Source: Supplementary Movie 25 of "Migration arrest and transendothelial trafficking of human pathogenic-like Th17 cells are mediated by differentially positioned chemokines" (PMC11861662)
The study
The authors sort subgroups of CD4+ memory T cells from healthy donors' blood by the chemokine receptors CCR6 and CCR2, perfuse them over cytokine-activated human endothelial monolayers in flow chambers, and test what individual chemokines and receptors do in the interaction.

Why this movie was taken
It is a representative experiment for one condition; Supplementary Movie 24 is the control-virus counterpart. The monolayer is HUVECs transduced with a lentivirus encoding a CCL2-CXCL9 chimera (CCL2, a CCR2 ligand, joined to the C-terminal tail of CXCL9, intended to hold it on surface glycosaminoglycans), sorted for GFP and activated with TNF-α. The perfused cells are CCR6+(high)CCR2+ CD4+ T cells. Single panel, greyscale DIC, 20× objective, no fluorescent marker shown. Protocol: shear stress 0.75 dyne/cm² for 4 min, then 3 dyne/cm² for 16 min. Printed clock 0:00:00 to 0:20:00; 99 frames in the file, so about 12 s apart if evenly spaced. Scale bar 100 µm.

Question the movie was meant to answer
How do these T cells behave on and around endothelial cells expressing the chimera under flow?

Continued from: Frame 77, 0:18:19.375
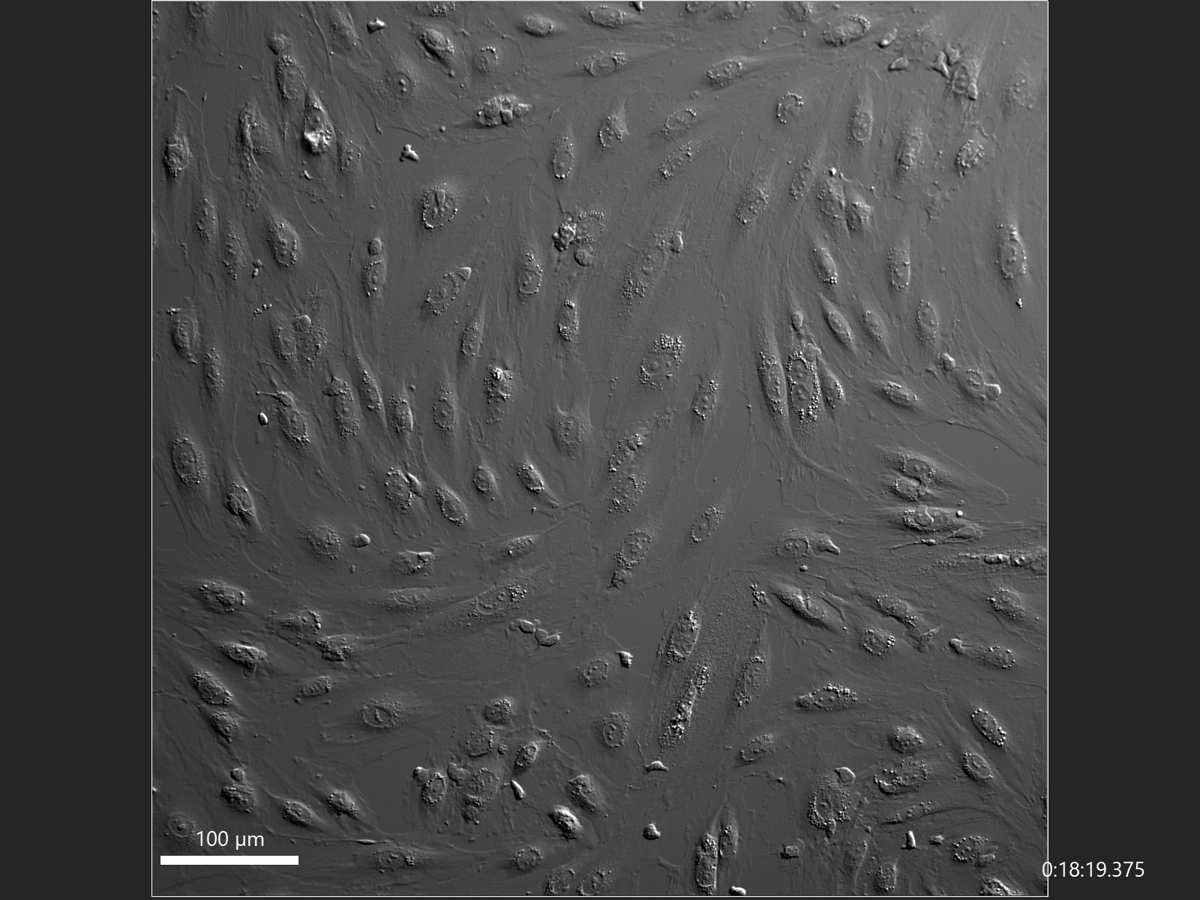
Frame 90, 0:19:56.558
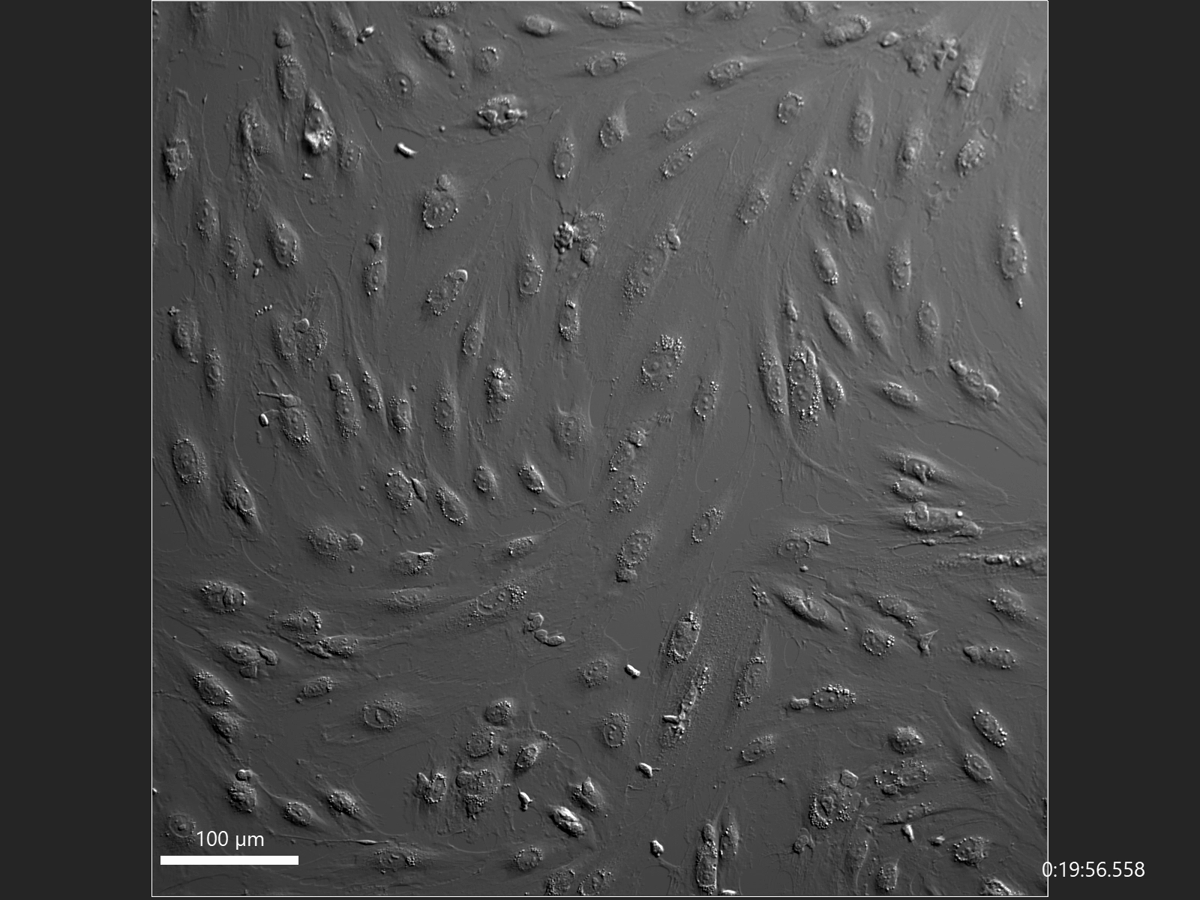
T cells are still crossing, probably, nearly 16 minutes after the planned shear rise. One round, bright cell shifted about 5 µm to touch a granular endothelial cell, and by 19:46 had lost its refractile edge and become a pale disc against that cell's side. This fading, within 90 s, matches the earlier likely crossings. The same cell had been bound nearby since at least 7:34, so a T cell can search the surface for 12 minutes or more and still change over at the end. A bright body beside another endothelial nucleus likewise gave way to flat lobes, which suggests spreading under the sheet but could still be flattening on top.

Several T cells remain on the surface, bright and compact or rod-shaped, and most crept only about 8–12 µm, so they are adherent but searching slowly. One bright cell appeared over a granular endothelial cell by about 19:17; its origin is unclear. Flat cells keep changing outline, so their actin machinery is still active.

Little moves after 19:54, but these images are under half a second apart, too brief to show that crawling stopped. The outcome stays mixed, and the chimera's share still needs the control-virus comparison.

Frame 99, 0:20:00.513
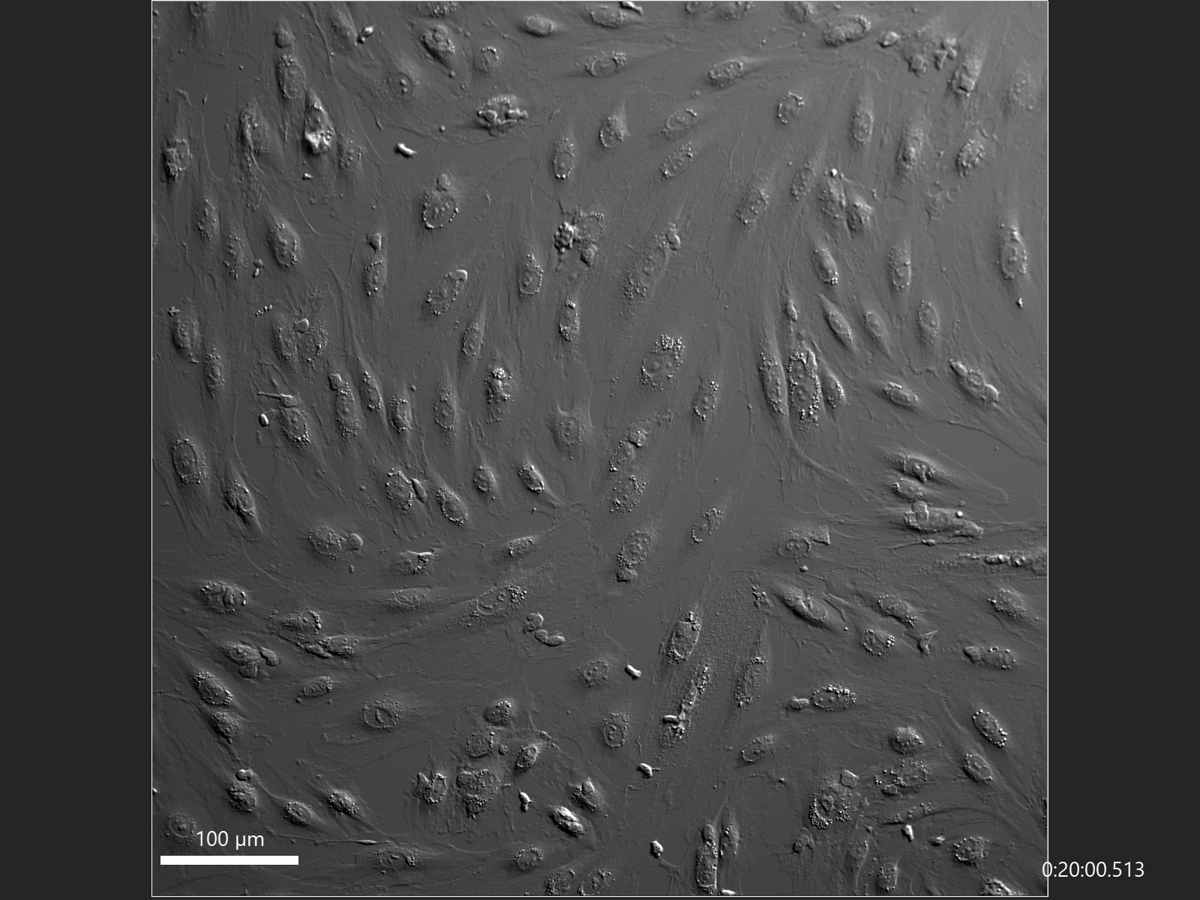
The T cells and endothelium show no visible change over these last four seconds. At the crawling speeds measured earlier, 7 to 15 µm/min, a T cell would advance only about 0.5 to 1 µm, so this stillness does not mean that motility or crossing has stopped. No bound cell detaches and no new one arrives, but the interval is too short to judge either rate.

The experiment therefore ends with a divided population. Some T cells remain bright and compact on the surface, presumably held by integrins, while pale, flat cells lie beside endothelial nuclei and have probably crossed. The endothelial sheet still looks continuous, so any crossing has left no obvious gaps. The movie fits arrest, crawling and probable crossing on chimera-expressing endothelium, but only the control-virus movie can show how much the retained CCR2 ligand adds.

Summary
The system models T cells leaving an inflamed venule: flowing T cells arrest on TNF-α-activated endothelium, then crawl and may cross it. From other work, chemokine signals activate integrins that bind ICAM-1 and VCAM-1; none of these molecules is visible here. The endothelium started almost bare at 0:00. Several dozen T cells had arrested by 1:51, and many had polarized and begun crawling by 4:28. Passing cells then became rare, so later changes come mostly from cells already bound. Most stayed bound through the shear rise after 4:00, and a streak about four times longer at 4:59 supports that rise. The first cell flattened by 2:33, a neighbouring pair did so in clear stages by 6:17, and many followed, often within one to three minutes. These flat bodies probably moved under the sheet, and some kept migrating. Newly attached bright cells fell from about 50 at 4:28 to about 11 at 20:00. Flattening or crossing explains much of that fall and detachment some. The endothelium stayed visibly continuous.

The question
The movie answers partly. On chimera-expressing endothelium, these T cells arrest (1:51), crawl at roughly 7–15 µm/min and mostly resist the higher shear (4:28–6:17). Many then probably transmigrate (from about 2:33 to 19:46). One cell shows the stages best: round at 9:04, lobed and flat by 11:43, migrating with low contrast by 18:19. A minority remains on the surface at 20:00. DIC cannot prove that a flat cell lies underneath, though in a similar chamber with other CCR6+CCR2+ T cells, confocal imaging confirmed crossing, CCR6 supported arrest and CCR2 blockade cut crossing but not arrest (PMC5869018).

In the control-virus movie, fewer cells were bound at 4:28, about 22, and about 9 stayed bright at the end; some flattened there too, so the chimera is not required for that change. Fewer cells also seemed to stream past, so the difference in arrest cannot be credited to the chimera. Nor do single movies with and without a CCR2 antagonist on chimera endothelium settle which step it changes. That needs crossing counted per arrested cell across replicates.

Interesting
Probable crossers often end beside endothelial nuclei or granules (12:12, 18:19, 20:00). They may cross near the cell body, or crawl there afterwards and lodge against the thick region. The position is fairly clear, but the cause is a guess. Live confocal imaging with labelled VE-cadherin, membrane and T cells would locate each crossing.

Contrast loss sometimes reversed: one cell faded to a pale disc at about 3:00 and was round and bright by 4:28, and a dim, ragged cell brightened around 18:19. This could be reverse migration, but surface flattening is at least as likely. Confidence is high for the reversal, low for its cause. Adding a T cell surface antibody without permeabilization, with confocal sections, would show which cells are still exposed to the flow.

The flat pair on open endothelium stayed together from about 6:17 to 20:00, changing shape but travelling only about 20 µm. It flattened where a large, loosely held rounded cell had sat until about 3:00, so that spot may have been a weak place in the sheet, or the cells may adhere to each other. Confidence is high for persistence, low for cause. Labelled VE-cadherin and differently dyed T cells could test this.

